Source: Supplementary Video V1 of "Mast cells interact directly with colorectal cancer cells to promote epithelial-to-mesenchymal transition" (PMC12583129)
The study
The authors culture human mast cells together with human colorectal cancer cell lines and ask how the two cell types affect each other. The mast cells are either the LAD2 line or mast cells differentiated from human bone marrow CD34+ cells (BMMCs); the cancer cells are HT-29 (BRAF mutant) or SW403 (BRAF wild type).

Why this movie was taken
It belongs to the live imaging of direct coculture. Mast cells were labelled with DiO, a lipophilic dye (green); the cancer cells were unlabelled and are seen only in the grey transmitted-light image. Mast cells were added to cancer cells already attached to a coated glass-bottom dish, and imaged immediately on a spinning disk confocal microscope at 37 °C. The caption does not say which mast cell and cancer cell pair is shown, and no drug treatment is mentioned for it. Single panel, 18 frames; scale bar 50 µm. No clock is printed; similar cocultures were filmed for 1 or 4 h, but the interval and duration here are not stated.

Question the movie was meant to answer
How do the labelled mast cells behave in the presence of the cancer cells, in position, shape and distribution of the green label?

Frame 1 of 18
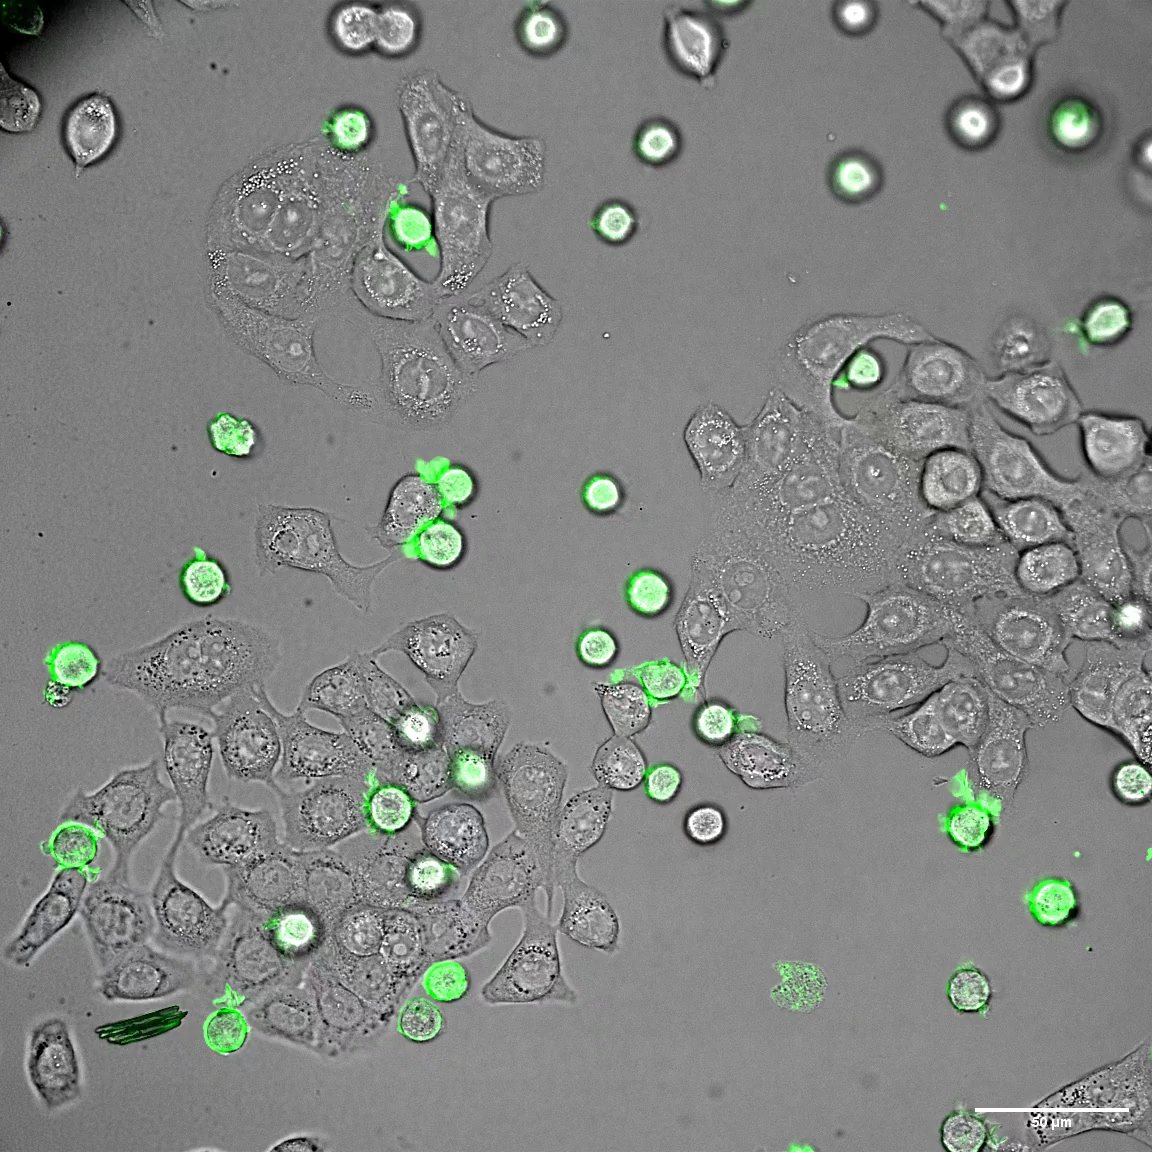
This coculture pairs mast cells, granule-packed immune cells that sense their surroundings through surface receptors and adhesion molecules, with colorectal cancer cells, epithelial cells that stick to one another and to the coated glass. The movie probes whether mast cells seek out, hold and remodel themselves around tumour cells, and whether their membrane ends up elsewhere. DiO sits in mast cell lipid membranes, so it shows cell outline, protrusions and shed or transferred membrane; it does not directly report granule release.

The cancer cells are already spread in cohesive islands, with clear nuclei and many small vesicles or droplets. Most mast cells are still compact spheres about 14 µm across, as expected of suspension cells that have just settled, and several out-of-focus ones sit on top of an island. Some have already begun to engage: two press against one cancer cell with broad DiO-rich ruffles, and another extends processes in both directions between neighbouring cancer cells. Isolated mast cells also bear small protrusions, so the coated glass or general activation could contribute, and contact with tumour cells need not be the only trigger. The cancer cells carry little obvious DiO, a useful baseline for judging later membrane transfer.

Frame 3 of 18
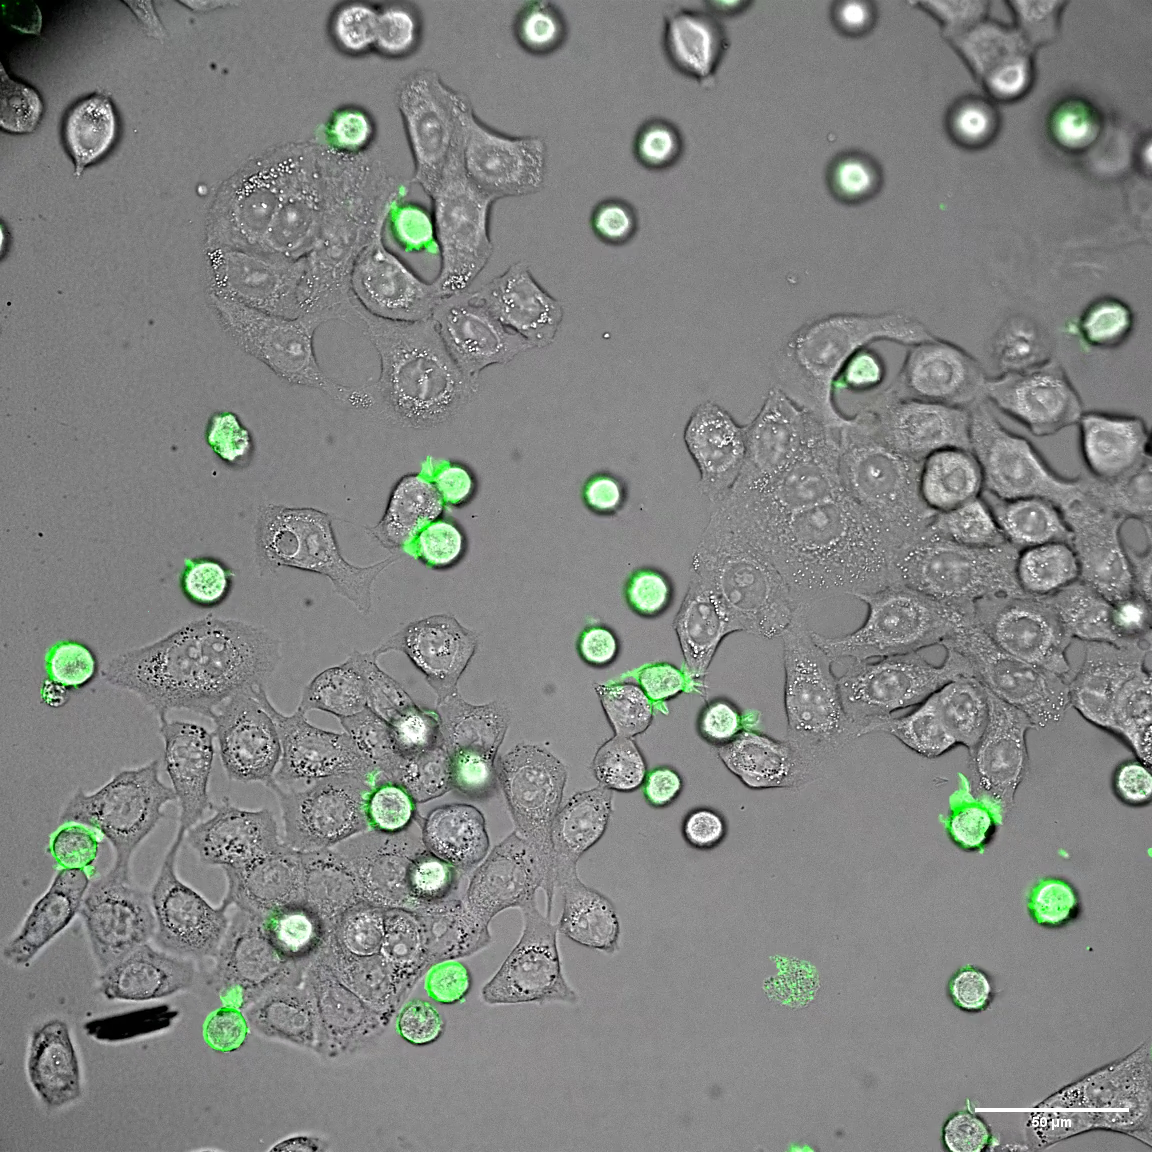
Mast cells are remodelling their surface while their bodies move only about 2 µm or less, so this is local probing and gripping rather than migration toward the tumour cells. The mast cell bridging neighbouring cancer cells shows it best: its body becomes more angular and stretched, and its DiO-labelled processes sharpen into fingers at the contacts, as if pulled taut between anchors. At the lower edge of the large island, another mast cell gathers a ragged, branched protrusion into a compact lobe, while one beneath the right-hand island reshapes its fan around a tall point. Actin-driven ruffling and retraction probably underlie this.

Mast cells without tumour contact are also active: one changes its lobed outline, and others shorten their small protrusions. Contact is therefore not needed for ruffling, though it may stabilise it. One cancer cell carries a round vacuole about 9 µm wide beside its nucleus, present from the start and free of obvious DiO, so it is not something the mast cells have just delivered. A loose DiO-labelled fragment a few micrometres across drifts in the medium near an isolated mast cell, so free membrane already exists in this culture and a later free bead need not be freshly shed. No clear membrane transfer is visible yet.

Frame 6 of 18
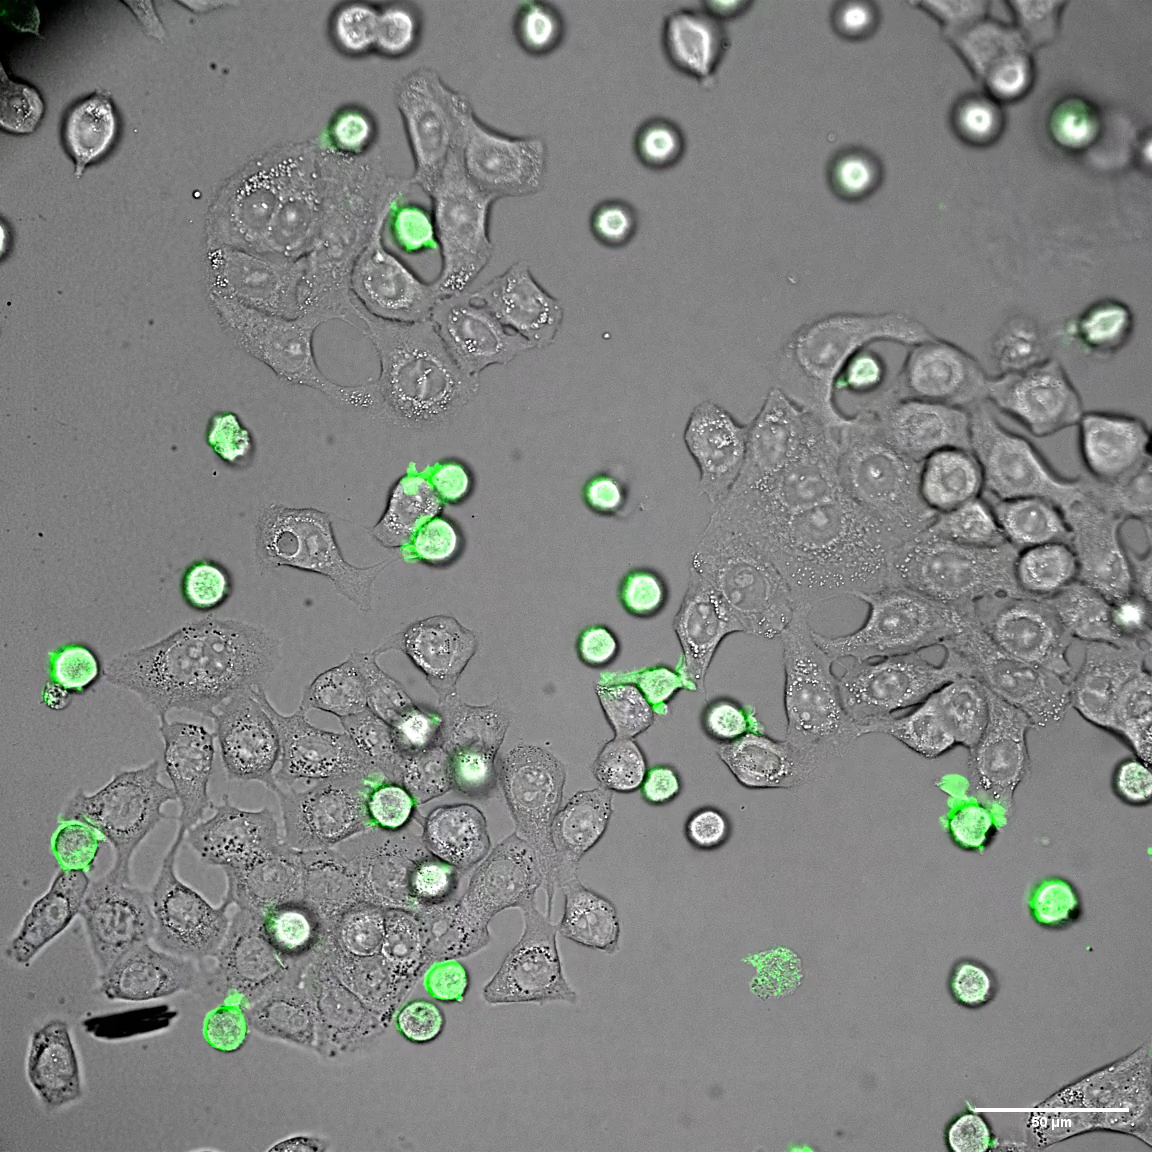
Mast cells are consolidating some contacts by spreading membrane over the tumour cell surface, beyond probing at the edge. On the cancer cell held by two mast cells, the upper one advances a broad DiO-labelled sheet across its partner's margin, and the bridging mast cell broadens its process along the top of the neighbouring cancer cell while its opposite fingers merge into a few thicker ones. Actin-driven spreading stabilised by adhesion is likely. The label still looks continuous with the mast cells, so this is overlap, not demonstrated transfer.

Other protrusions fail or reshape: an isolated mast cell loses its small projections and rounds up, and the one beneath the right-hand island now holds its tall point as a lobe on a very thin neck or already pinched off.

A thin, punctately labelled cell or large cell fragment on bare glass, which touches no tumour cell, shifts about 7 µm while turning and changing its outline. It could be crawling, but a loosely attached membrane remnant could also slide and twist like this, so it is weak evidence for migration without contact.

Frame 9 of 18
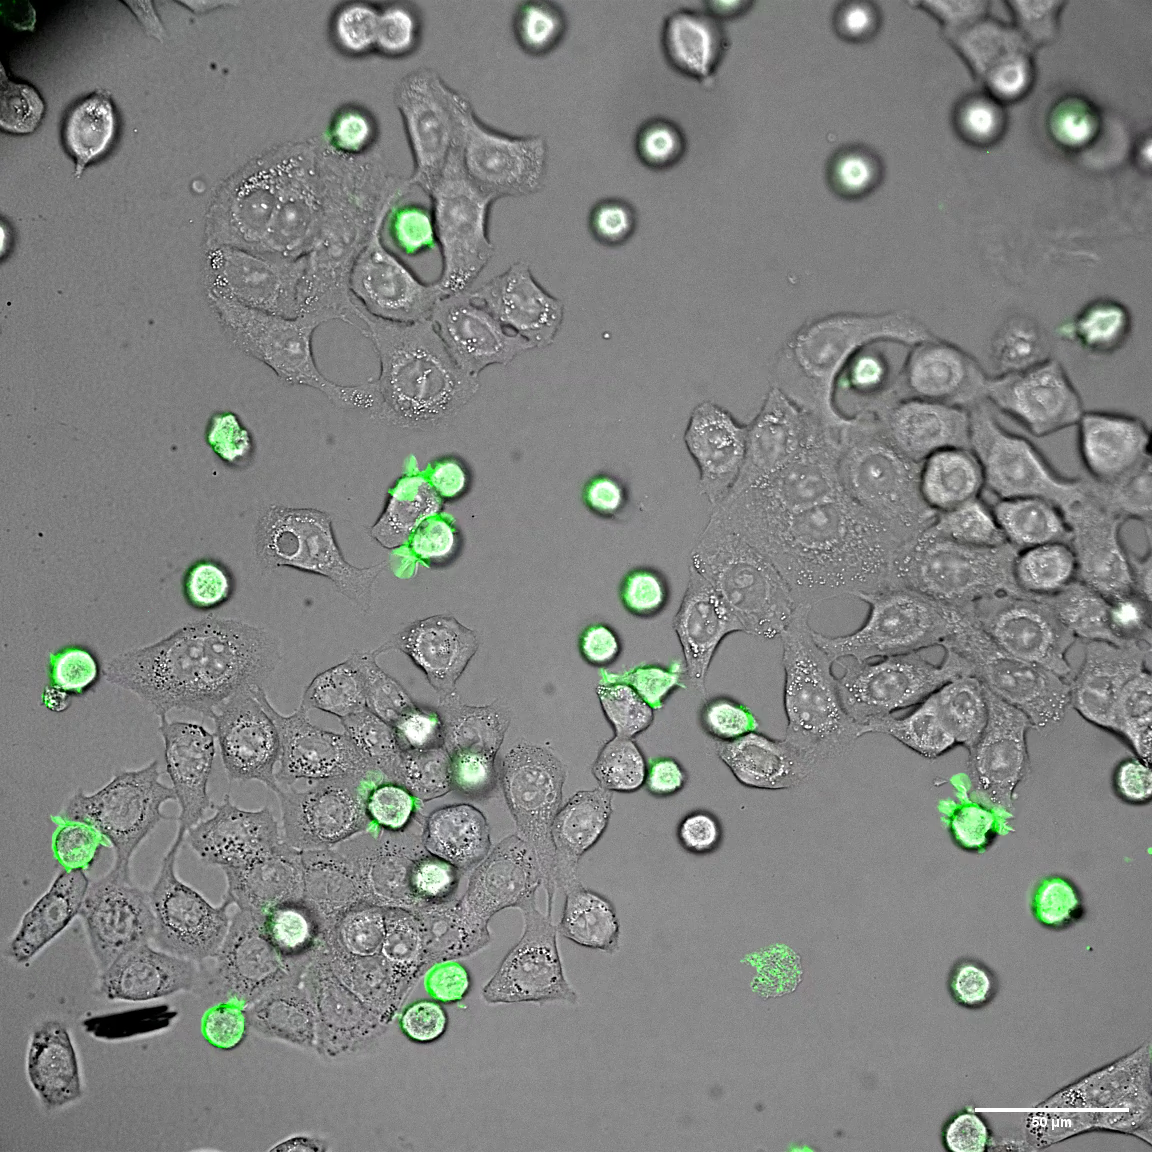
Mast cell contacts are diverging: some are spreading while others let go. On the cancer cell held by two mast cells, the lower one steadily pushes out a DiO-rich, lobed fan past its partner's edge onto the glass, and the upper one widens its sheet over the cancer cell and raises a new lobe. Both bodies hardly move, so this is probably actin-driven lamellar spreading from an anchored cell.

The bridging mast cell seems to lose its grip on one side. Its far fingers shorten and draw back about 3 µm from the tapered cancer cell, while its other processes stay on the neighbour, as expected if contraction exceeds adhesion at the weaker anchor. Nearby, a round mast cell elongates to about 1.75 times its width and gathers its ragged ruffles into a compact cap, suggesting polarisation.

Mast cells in the gaps within two islands retract processes and round up, so proximity to tumour cells does not ensure lasting spreading. The DiO-rich sheets still appear joined to mast cells, with no clear transfer. A loose DiO-labelled fragment drifts in toward the mast cell beneath the right-hand island; it comes from the medium, not from that contact.

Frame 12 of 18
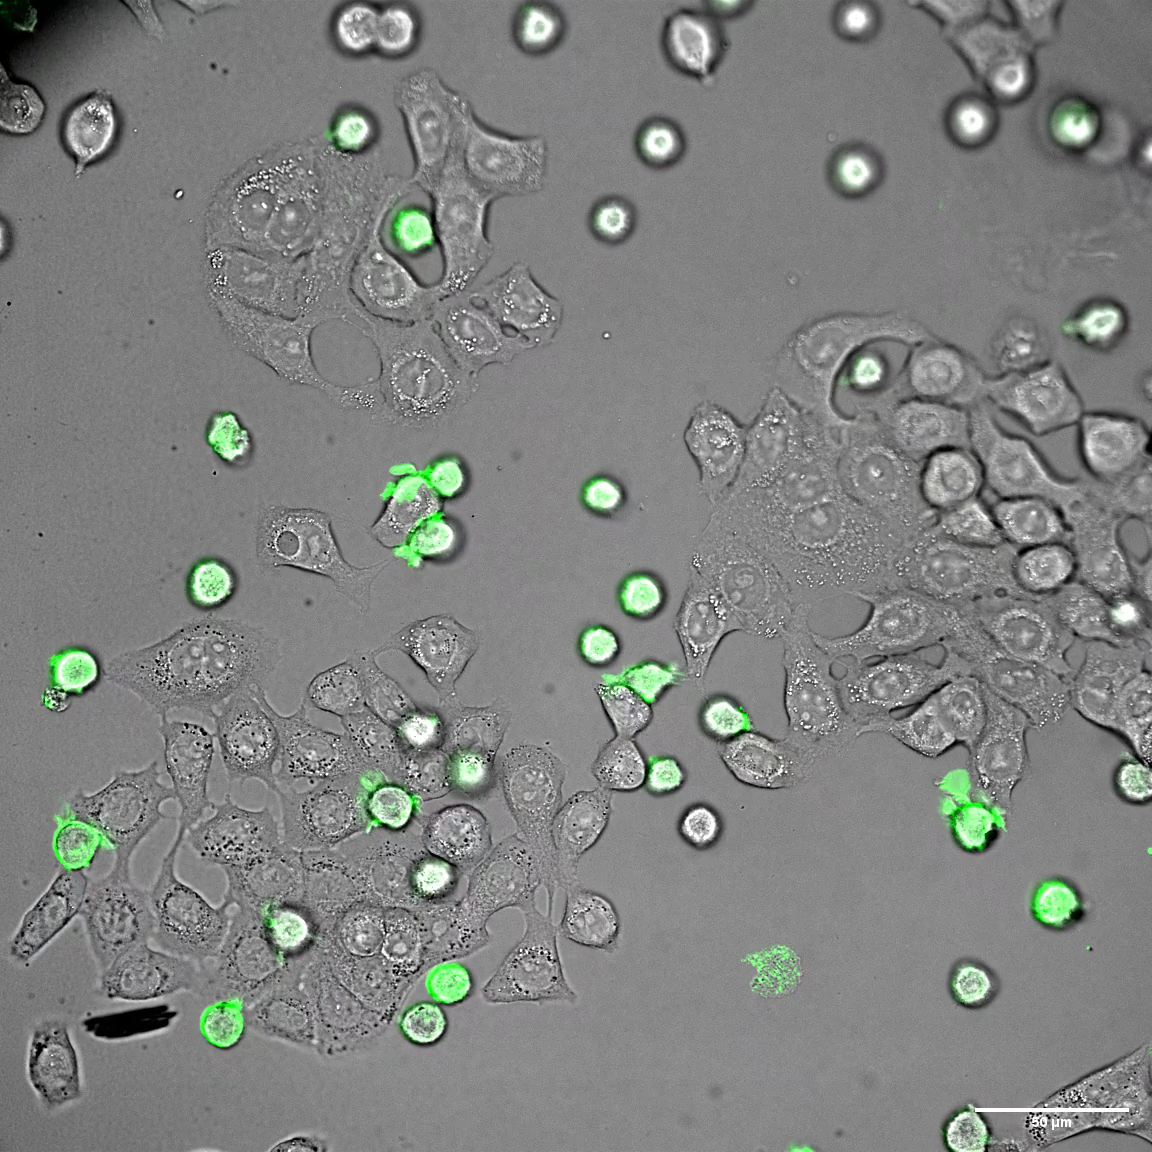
Mast cells are holding their contacts while continually rebuilding the membrane around them, so the broad fans are turning out to be transient. On the cancer cell gripped by two mast cells, the lower one loses the fan it had spread onto the glass: the fan collapses to a narrow finger, then a short lobe. Its partner instead keeps its sheet over the cancer cell, pushes new ragged lobes past the far margin, and tips its upright lobe sideways. Both bodies stay put, which probably reflects stable adhesion at the contact, with actin-driven protrusions elsewhere folding back when they fail to anchor.

Beneath the right-hand island, a mast cell merges its jagged projections into a large rounded lobe beside the tumour cell. On the lower-left island, mast cells that have carried DiO-labelled fingers or ruffles since the start keep them spread over the cancer cells, so these are long-held contacts rather than new ones. The bridging mast cell stops losing ground: its remaining fine fingers hold their distance from the tapered cancer cell. The elongated cell shortens somewhat but stays oval and keeps its cap, so its polarity outlasts the ruffling that preceded it. The sheets and lobes still appear attached to mast cells, with no clear transfer.

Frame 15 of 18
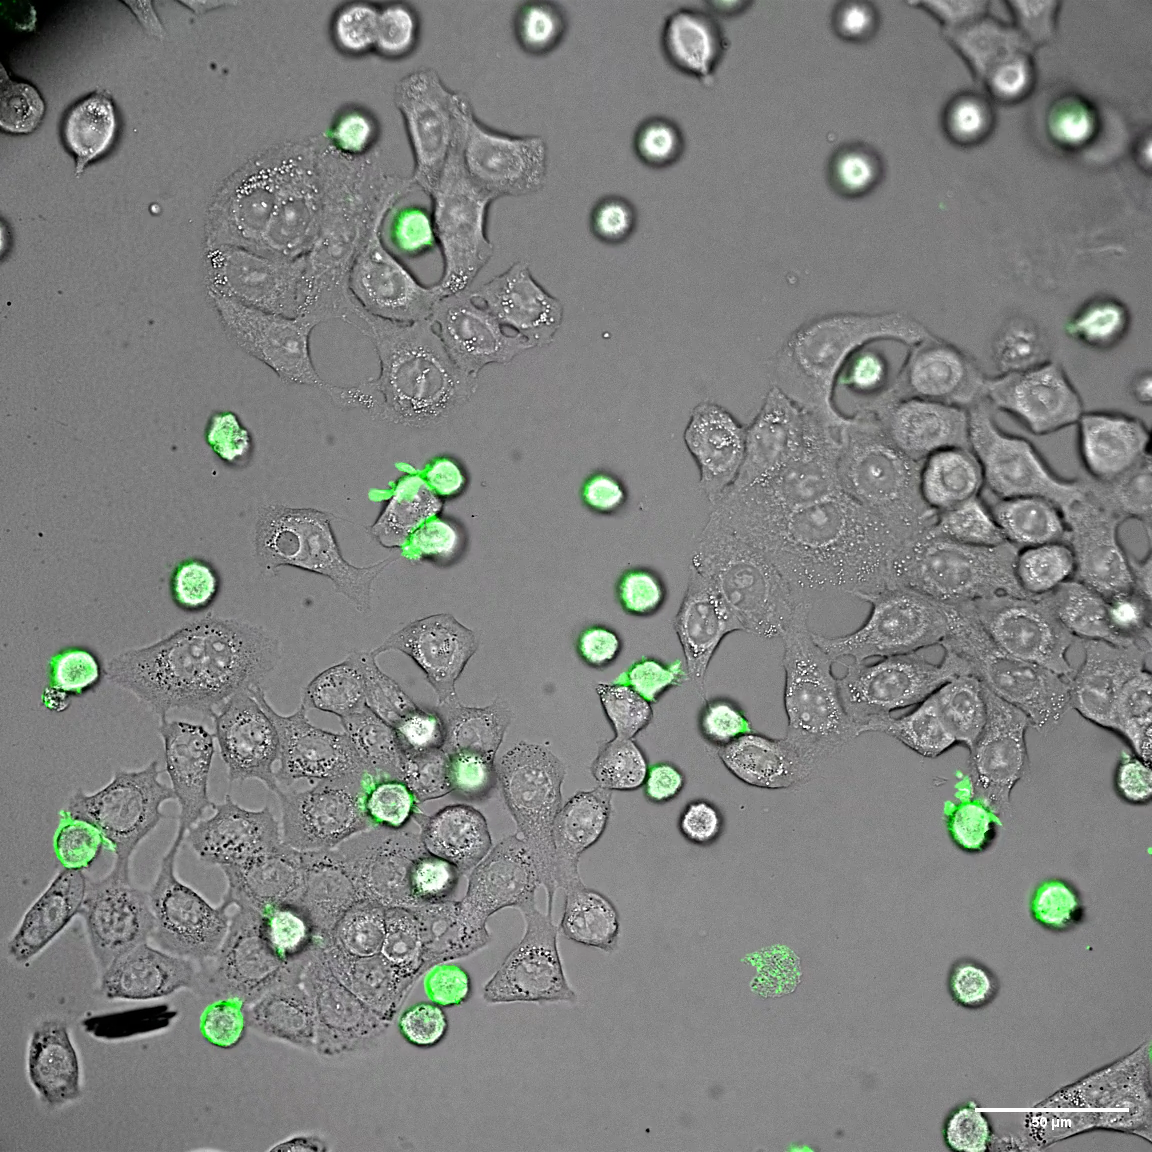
Mast cells are letting broad free lobes collapse while keeping the membrane that lies on tumour cells. Beneath the right-hand island, the large lobe first narrows into a column, then crumples into a folded stack still joined to the cell, with one DiO-rich bead about 3 µm across just off its tip. A retracting lobe pinching off its end would produce this, and it is the best candidate so far for shedding. The bead could instead be one of the loose labelled fragments already drifting in the medium, or still be tethered out of focus, and uptake is not shown.

On the doubly held cancer cell, the upper mast cell keeps its sheet in place, shortens the lobe it had tipped sideways, and extends a club-shaped process past the far margin; its partner folds its remaining lobe into the contact. The bridging mast cell pulls its process in about 3 µm along its left-hand neighbour, while its fine fingers toward the tapered cancer cell barely advance, so it is becoming more compact and has not regained that grip.

One isolated round mast cell shifts about 5 µm without a leading protrusion, probably rolling or drifting on weak adhesion. The cancer cells barely change.

